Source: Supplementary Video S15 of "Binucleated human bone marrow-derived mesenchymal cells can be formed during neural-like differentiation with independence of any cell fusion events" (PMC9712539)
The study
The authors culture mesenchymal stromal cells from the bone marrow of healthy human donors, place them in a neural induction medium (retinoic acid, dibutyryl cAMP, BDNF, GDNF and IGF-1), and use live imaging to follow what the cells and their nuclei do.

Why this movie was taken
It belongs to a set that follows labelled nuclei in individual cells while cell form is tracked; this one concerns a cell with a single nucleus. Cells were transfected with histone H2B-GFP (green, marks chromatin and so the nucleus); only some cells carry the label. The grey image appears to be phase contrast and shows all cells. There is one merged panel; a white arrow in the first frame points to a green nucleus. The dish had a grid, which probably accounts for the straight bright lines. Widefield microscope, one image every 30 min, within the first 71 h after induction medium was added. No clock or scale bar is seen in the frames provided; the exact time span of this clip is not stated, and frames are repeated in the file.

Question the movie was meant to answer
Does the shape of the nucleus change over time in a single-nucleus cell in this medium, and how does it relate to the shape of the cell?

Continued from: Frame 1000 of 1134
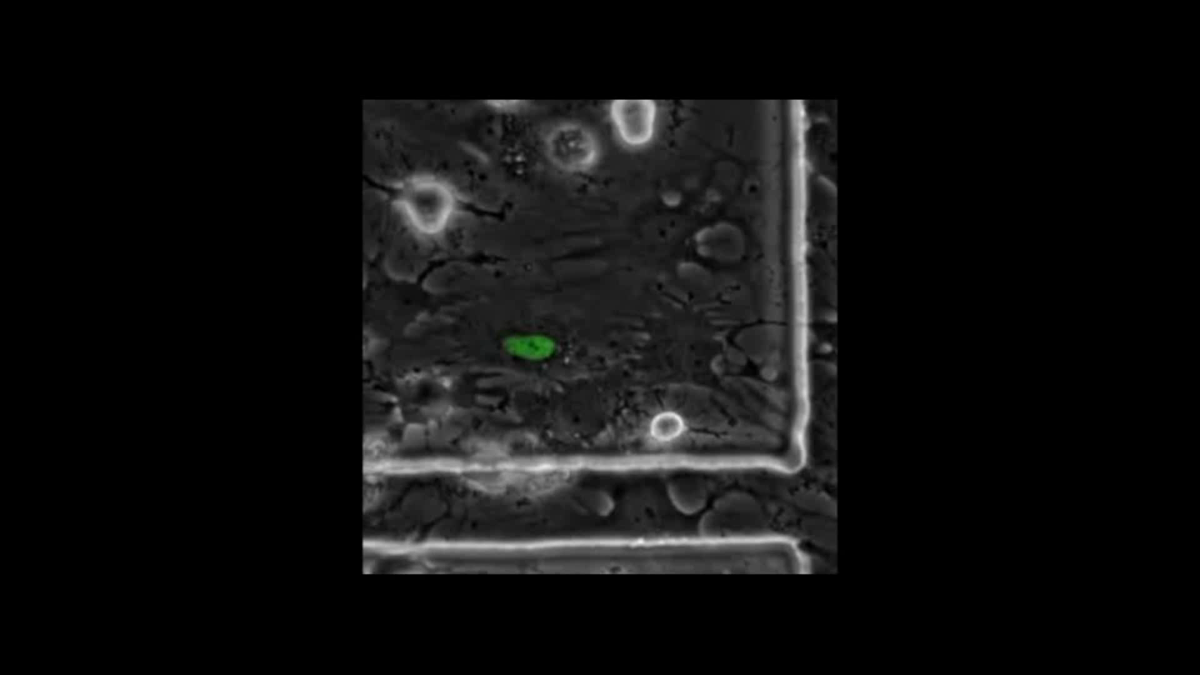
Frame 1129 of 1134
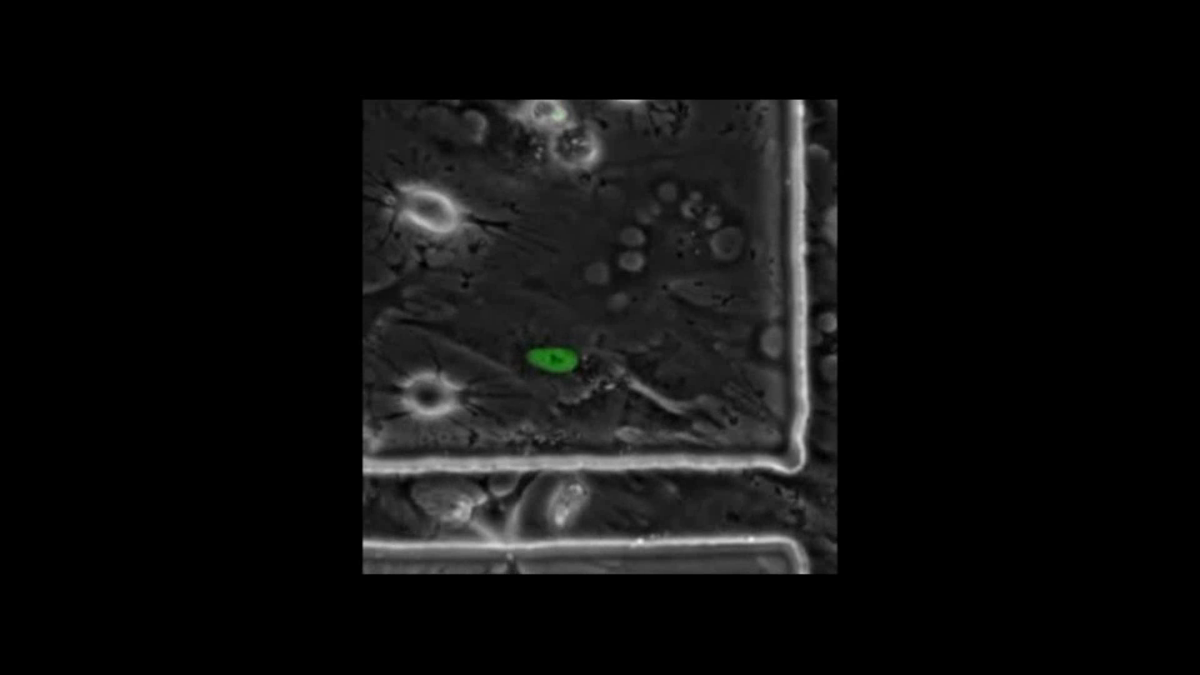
The arrowed cell's nucleus settles into a smooth, elongated oval with only a slight taper at one end, close to where it began, so its lobing was largely reversible while recovery lagged well behind respreading. Its outline is now about 40% larger in projection than at the start, as would fit a nucleus pressed flatter in a thinner cell. Cell tension and flattening probably restored it. The nucleus still tilts and shuttles a short way along its axis, nucleolus visible and chromatin uncondensed.

The small bright sphere near the grid abruptly swells into a pale, granular body and is gone in the next image, so that cell probably died or detached. Below the arrowed cell, the fringed cell thins until its nuclear region shows, then contracts: its edge scallops between anchored spikes before it rounds up on radiating fibres, probably retraction fibres left at old adhesions. Its unlabelled chromatin cannot exclude mitotic rounding, although no division is seen. A cell at the grid line instead draws out a branched process.

The long-rounded cell gains fine processes but stays haloed, so my reading of bipolar respreading was premature. Pale, smooth balloons multiply in an arc near the grid, probably blebs on a flat cell. Faint H2B signal appears in a haloed cell at the field's edge.

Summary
In adherent stromal cells, adhesions and actomyosin tension spread the cell and probably shape the nucleus through cytoskeletal links, while lamins and chromatin resist. The clip holds 142 different images, each repeated for 8 frames; at 30 min per image it spans about 71 h, and 16 frames are 1 h. The arrowed cell began as a spindle with an oval nucleus (frame 1), then retracted into a haloed sphere by frame 82 (about 5 h). While it was round, its nucleus bent, became waisted, entered bulges, travelled around the margin and repeatedly became compact (frames 82–433, about 5–27 h). Loss of opposed tension probably let internal forces dominate. The cell then respread from about frame 441, passed through a bipolar form around frame 610 (about 38 h) and thinned. Its nucleus was a marked club at first, then filled out gradually over about the next 25 h, to a nearly smooth oval by frames 1000–1129 (about 62–71 h). Other cells rounded, respread or were lost, asynchronously. The arrowed nucleus showed no division or fragmentation.

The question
Yes: the nucleus changed shape repeatedly and largely reversibly. It was oval in frame 1, bean-shaped by 82, waisted by 145, disc-like at 289, club-shaped at 538 and 688, and oval again at 1129. Its relation to cell shape was loose: both were elongated at the start, the nucleus lobed within a round cell, and the lobes outlasted rounding. The narrow end was about 0.76 of the broad end's width at the start, 0.44 early in respreading (frames 500–560), 0.56 by 664–688 and 0.70 by 856–1000. The movie answers clearly that nuclear shape changes, but only partly how it relates to cell shape. It follows one cell well, thin edges are hard to trace, tilting can mimic rounding, and 30 min intervals hide cause and effect. This clip has no control medium, so it cannot attribute the changes to induction; in a later study of such cells by time-lapse, nuclei in non-inducing medium did not change shape (PMC10848534).

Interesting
First, nuclear recovery lagged behind respreading (frames 499–1000) and was gradual. The lag is clear in this cell; slow lamina relaxation or lasting cytoskeletal constraint is a guess. Elsewhere, elongated fibroblast nuclei kept their shape after the cell around them was removed, and nuclei are proposed to change only as nearby cell boundaries move (PMC8730821), so this nucleus may have needed continued flattening. Live lamin A/C imaging in 3D, with lamin knockdown or LINC disruption, could separate these.

Second, the nucleus travelled about half a turn around the rounded cell in about 2.5 h, broad lobe leading (frames 370–427), and the grid-corner nucleus also changed margins. The movement is fairly certain; its motor is unknown, and rolling of the smooth cell cannot be excluded here. In comparable cells with fixed projections, rotation did not explain such moves, and the bulges held little filamentous actin but had tubulin at their rim (PMC10848534). Imaging every minute with labelled centrosome and actin, while inhibiting dynein or myosin II, could test microtubule transport against cortical flow.

Third, cells sharing a rounded state diverged: the arrowed cell respread, while others blebbed and vanished (frames 720–856). Rounding may therefore be a vulnerable stage, so late cells could be survivors rather than representatives of the original population. I am moderately confident of the losses, less of death. Caspase and membrane-integrity reporters, with tracking of every cell in induced and control media, could test this.

